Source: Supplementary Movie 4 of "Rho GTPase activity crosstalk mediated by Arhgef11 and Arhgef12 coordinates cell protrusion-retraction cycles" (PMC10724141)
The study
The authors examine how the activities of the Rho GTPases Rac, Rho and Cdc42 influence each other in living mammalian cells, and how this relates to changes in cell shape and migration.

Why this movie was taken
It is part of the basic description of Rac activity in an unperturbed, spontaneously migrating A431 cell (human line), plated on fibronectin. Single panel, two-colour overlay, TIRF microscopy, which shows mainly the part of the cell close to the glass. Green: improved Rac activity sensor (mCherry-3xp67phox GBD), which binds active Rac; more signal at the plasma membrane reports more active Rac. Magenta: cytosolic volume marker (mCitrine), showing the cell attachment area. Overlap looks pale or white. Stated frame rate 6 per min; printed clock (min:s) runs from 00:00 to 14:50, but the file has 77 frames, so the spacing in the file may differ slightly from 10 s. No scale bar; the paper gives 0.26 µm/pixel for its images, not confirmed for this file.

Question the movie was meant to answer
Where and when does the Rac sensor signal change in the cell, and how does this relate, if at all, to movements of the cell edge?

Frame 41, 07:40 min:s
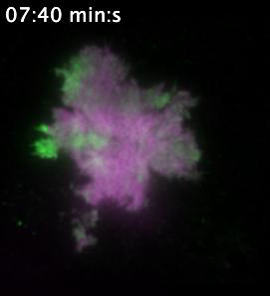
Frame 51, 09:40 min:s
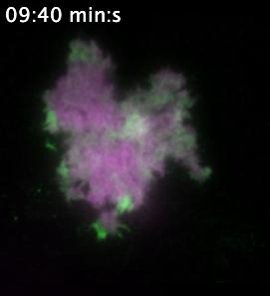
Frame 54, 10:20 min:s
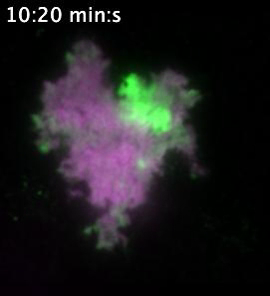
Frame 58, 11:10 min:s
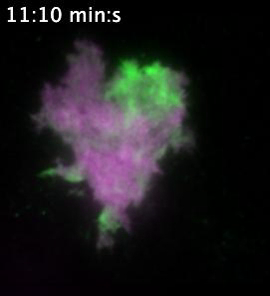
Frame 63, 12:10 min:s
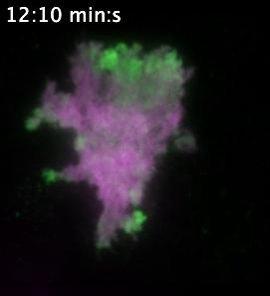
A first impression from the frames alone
The largest Rac event starts inside the attached area, splits, and clears from its origin outward. Seen: a pale patch with only modest sensor excess at 09:40 becomes the brightest Rac zone by 10:10. It splits into a branch that advances as a sheet and a branch that crosses the flank to its outer margin. By 11:10 the active zone lies distally around a dimmer but still attached area. Established: outward spread with a cleared centre is typical of excitable media, and ventral actin waves occur in other cells. Inference: a Rac wave with a refractory wake may seed the new sheet, and the meeting edge decides whether protrusion follows. A fold or changed membrane-glass distance is less likely because the sensor far exceeds the volume marker, but is not excluded.

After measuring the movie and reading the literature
One Rac burst starts inside, before edge moves
In one crawling A431 cell, the largest burst of Rac sensor signal starts about 6.5 µm inside the attached area, spreads outward over roughly 40 to 60 seconds and is followed by a new sheet in a neighbouring cleft, but most other interior bursts are not followed by local growth, and such waves are already known in other cells.

The claim kept is small: in one event, in one A431 cell, Rac sensor rises inside the attached area, spreads outward, and only then does a nearby cleft fill with a new sheet.

The tests that fail come first. If interior Rac bursts seeded protrusions, local growth should follow them. With one fixed test, it reached the top quartile after 4 of 17 bursts in this movie and 1 of 6 in the other Rac movie, no better than chance. The target event itself does not stand out by that measure, because flank loss offsets cleft gain. A refractory wake should leave a dip; the ratio afterwards is 1.07 to 1.00 of its earlier value, with no undershoot. The outer flank was already withdrawing before activity peaked there, so the idea that the edge decides the outcome is not supported. No membrane marker, dead sensor or actin marker is available.

What is seen is nevertheless clear. A patch appears about 6.5 µm from any free edge while the volume marker below it does not change. At 10:10 the sensor on old ground is up 166% and the marker 14%, and 92% of active pixels lie where the cell was already attached. Peak time increases with distance from the seed on both branches, two lobes separate for about three frames and partly rejoin, and the origin fades before distal sites. The cleft edge first jumps at frame 53 at all four thresholds, 10-30 s after the rise. One 10 s frame is missing at that jump, so the exact lead and the way the burst grows are uncertain.

Cause and mechanism are untested. A ventral signalling wave is the best inference; graded ignition of neighbouring patches, or added membrane near the glass, would look similar.

Interior bursts are common: 20 here, 6 in Movie 3, and 2 near-rim sites in the Rho movie. The paper's Fig. 4e kymograph shows interior green patches without comment. Its edge analysis covers about 3 µm, and over 23 cells its Rac correlation is greatest at 35 s, which does not suggest a general lead.

The nearest opened paper shows actin and glycolytic waves on the basal surface of human epithelial cells producing protrusions at the edge; Rac reporters ride such waves in Dictyostelium. What remains is one example with a Rac sensor in A431: real, ordinary in kind, and of modest interest.

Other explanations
1. Patches igniting with graded delay, without self-propagation: about 20%. For: clumpy lobes, 10-20 s sampling, speed far above the 1.61 µm/min of U2OS F-actin waves. Against: peak time rises with distance on both branches.
2. More membrane near the glass (fold, ruffle, thin lamella): about 10% as main cause. For: no membrane marker in this movie; marker rises 8-14% early and 26-37% late. The authors used a CAAX membrane marker as control for the GEFs (Supplementary Fig. 5b), not shown for Rac. Against: sensor rise is many times larger, and the marker is flat at onset.
3. Ordinary edge-driven Rac in a new lamellipodium: about 5% as sole cause; the seed precedes edge motion at all four thresholds.
4. Rac rise and cleft filling share a cause or coincide: not excluded. The 4 of 17 count favours caution.
5. Bleaching, clock or display artefact: under 2%; mean levels steady, saturation only hides peaks.

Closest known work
Nearest: PMC12217304 (opened), MCF-10A M3 human epithelial cells: F-actin and aldolase waves on the basal surface, cytosolic control flat, protrusions emerging when a wave reaches the edge; waves that split or merge are allowed for in its Methods. Same: sequence, surface, cell class. Left as new: one example with a Rac sensor in an A431 cell.
PMC6413885 (opened): Dictyostelium, Rac reporters PAK1-GBD and PakB CRIB in expanding ventral waves. Same: Rac sensor. Differs: amoeba.
PMC12380181 (opened), review: ventral waves cause protrusion when they reach the edge.
PMC3206032 (opened): U2OS ventral F-actin waves, 1.61 µm/min, edge-independent, no Rac sensor in the passages read.
PMC4370635 (abstract only): Rac1/WAVE-dependent ventral rosettes expanding as waves in MDA-MB-231.
PMC8942371 (abstract only): Rac1-GTP rises before protrusions.
PMC7505206 could not be opened.

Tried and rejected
Refractory wake: no undershoot. General seeding of protrusion: chance level; the 45 px disc is crude and mixes gains and losses, as it does for the target event. Edge-decides idea: margin already retracting. Fixed intensity threshold: mislabels the thick centre, replaced by ratio. First interior count in other movies: did not separate noise, replaced. The onset test finds the visible Movie 3 spot at frames 29-32. Component linking merges later activity into the event (frames 51-77 at 1.5x), so its size rank is approximate.

